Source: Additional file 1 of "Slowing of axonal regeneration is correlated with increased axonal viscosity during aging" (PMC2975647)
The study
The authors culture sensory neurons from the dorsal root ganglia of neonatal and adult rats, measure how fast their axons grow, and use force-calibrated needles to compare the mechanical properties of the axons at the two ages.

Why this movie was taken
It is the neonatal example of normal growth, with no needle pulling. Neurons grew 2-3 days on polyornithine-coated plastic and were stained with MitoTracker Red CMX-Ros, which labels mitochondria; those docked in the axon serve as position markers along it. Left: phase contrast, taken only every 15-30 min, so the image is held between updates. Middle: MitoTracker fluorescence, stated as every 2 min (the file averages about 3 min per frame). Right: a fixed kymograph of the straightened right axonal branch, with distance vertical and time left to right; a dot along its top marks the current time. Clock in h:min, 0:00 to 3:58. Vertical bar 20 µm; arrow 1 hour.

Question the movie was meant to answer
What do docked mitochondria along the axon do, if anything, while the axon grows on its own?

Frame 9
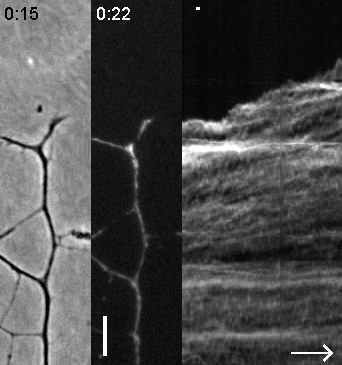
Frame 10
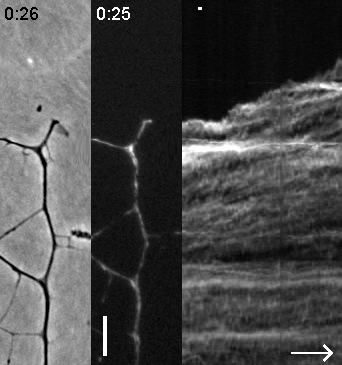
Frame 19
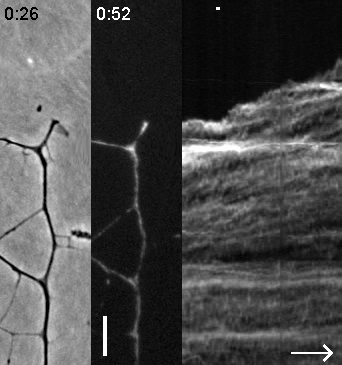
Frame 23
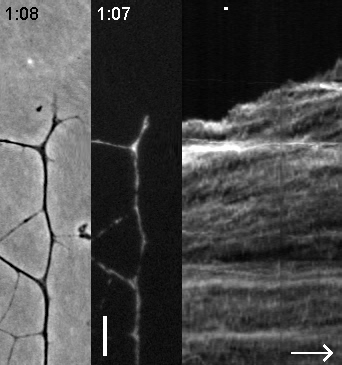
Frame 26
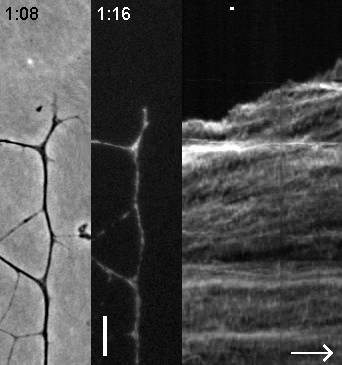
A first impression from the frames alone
Trunk mitochondria drift forward at a time when the tracked branch is not advancing. Seen: the right branch's mitochondrial front is level, yet the outer trunk pattern moves about 3 µm tipward between 0:25 and 0:52. The left branch leaves the field. Inference: the left branch may be drawing the shared shaft forward, so shaft movement would reflect the summed pull of all branches rather than the tip being watched. Internally generated shaft extension is another explanation. Drift without local tip advance is not explained by the background.

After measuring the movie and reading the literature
Axon shaft slides forward while one tip pauses
In all three pauses of the followed tip of one forked sensory nerve fibre, the mitochondria in the shaft behind it kept sliding forward and the paused tip filled with them; this is known behaviour, and the movie cannot show whether another branch was doing the pulling.

What cannot be tested comes first: nothing here severs a branch, and the left tip is outside the field in the reader's window, so which branch moves the shaft is unknown.

What is seen: a neonatal rat sensory axon ends in a fork, and the movie follows its right branch. For nearly an hour (0:00-0:57) that branch's mitochondrial front stays within 1.5 µm, then jumps about 8 µm. During the pause the mitochondria in the shared shaft keep sliding tipward: 4.2 µm in 0:03-0:25 and 2.5 µm in 0:25-0:52, close to the first reader's estimate. The authors' kymograph agrees. Stage drift is at most 0.3 µm, lost slack about 0.5 µm, and control comparisons returned 0.25 µm for no motion and 3.0 µm for an imposed 3 µm.

The same happens in 3 of 3 pauses in this one axon. In the second (1:22-1:49) drift was about 1.8 µm, nearly all in its second half. In the third (2:43-3:55) the right daughter tip stays put while its stem slides about 8 µm. In all three the paused tip or branch gains mitochondrial signal and forms a bright club in the first and third, although in the second some of this came from the fork.

The reader suggested that the left branch draws the shaft. In its favour, Fig 2A shows that branch lengthening from roughly 18 to 26 µm by 1:48, and in the third pause a sibling in plain view doubles in length. Against it, the visible left branch shows no outward shift in 0:25-0:52, though the same measure finds 3.5 µm in the next half hour; the fork shifts slightly toward the right; and the left share stays flat in the second pause. This leaves the sibling as a possible contributor.

Flow that continues through a pause and loads the tip is established. A review co-written by an author of this paper describes paused chick sensory growth cones with bulk flow continuing and mitochondria piling up, including flow at 25 µm/h behind a stationary tip; a Drosophila paper reports it for brief pauses. The source paper plots the kymograph in Fig 2C but I found no discussion of pauses or siblings.

I conclude: genuine, known behaviour, about 85% likely. The adult movie has no comparable pause. Only the sibling's share remains open.

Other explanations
1. Sibling branch draws the shaft (reader's reading): about 20% as main driver, 50% as contributor. For: left-branch tip passed the field edge within 0:10; uncropped Fig 2A, measured by eye, left branch about 18 to 26 µm between 0:00 and 1:48; in pause 3 the left daughter grew from about 10 to 20 µm. So a growing sibling is visible in 1 of 3 pauses; in the other two it is off-screen. Against: in 0:25-0:52 the visible left pattern gave no outward shift (-0.6 µm, r 0.94 vs 0.88 at zero), while the same measure found +3.5 µm in 0:52-1:19 (weak texture, not decisive); the fork shifted about 1 µm toward the right, not the left; in pause 2 the left-branch share was flat, 0.082-0.083.
2. Paused growth cone pulls while held in place: about 40% as contributor. Fork moves right, right branch does not lengthen, tip swells. No force readout.
3. Internally driven pushing: about 15%. The shaft straightens rather than buckles, weak evidence against.
4. Motile rather than docked mitochondria: about 10%. Some left-branch streaks are fast (7 µm in 21 min).
5. Stage drift, straightening or slack: under 5%.
Contributors can coexist, so these do not sum to 100%.

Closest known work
Nearest, PMC6275320 (opened): review stating that when chick sensory growth cones pause, or are held by a needle, mitochondria accumulate in them through bulk translocation; cases with a stationary growth cone and bulk advance at 25 µm/h. Same: drift without tip advance and loading of the paused tip. Left as new: neonatal rat, a forked axon, longer pauses.
PMC3823856 (opened): Drosophila; 'translocation of docked mitochondria continues when growth cones briefly pause', citing Miller & Sheetz 2006 and Reinsch 1991.
PMC5544698 (opened): bulk microtubule advance correlates with growth-cone advance (R2 0.71 chick, 0.47 Aplysia), with scatter.
PMC2063838 (Miller & Sheetz 2006; not openable): from memory its abstract calls this transport independent of growth cone advance; a lead only.
PMC4584967 (opened): cites Bray 1979, vectorial analysis of neurite outlines as evidence that growth cones pull.
PMC3911915 (search result only): branch competition for tubulin.
No paper measuring shaft drift against each of two sibling tips turned up in a few limited searches.

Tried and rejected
Shear-fit velocity by window: unstable in small windows, replaced by correlation of frame-averaged profiles. Mid-trunk (rows 200-258) after 0:39 and proximal speed in 0:39-0:54: conflicting answers, not used. Left-branch 3-frame steps gave 13-14 px jumps at the search limit, discarded. Trunk rows 170-215 in 0:52-1:19 and 1:46-2:13 gave negative shifts at r 0.3-0.6, taken as mismatches. Fork by line intersection suggested 5-6 px; the blurred-intensity position gave 1-2 px and was kept. Adult outer-trunk drift was small or ambiguous and its front measure hit the search limit at the end.

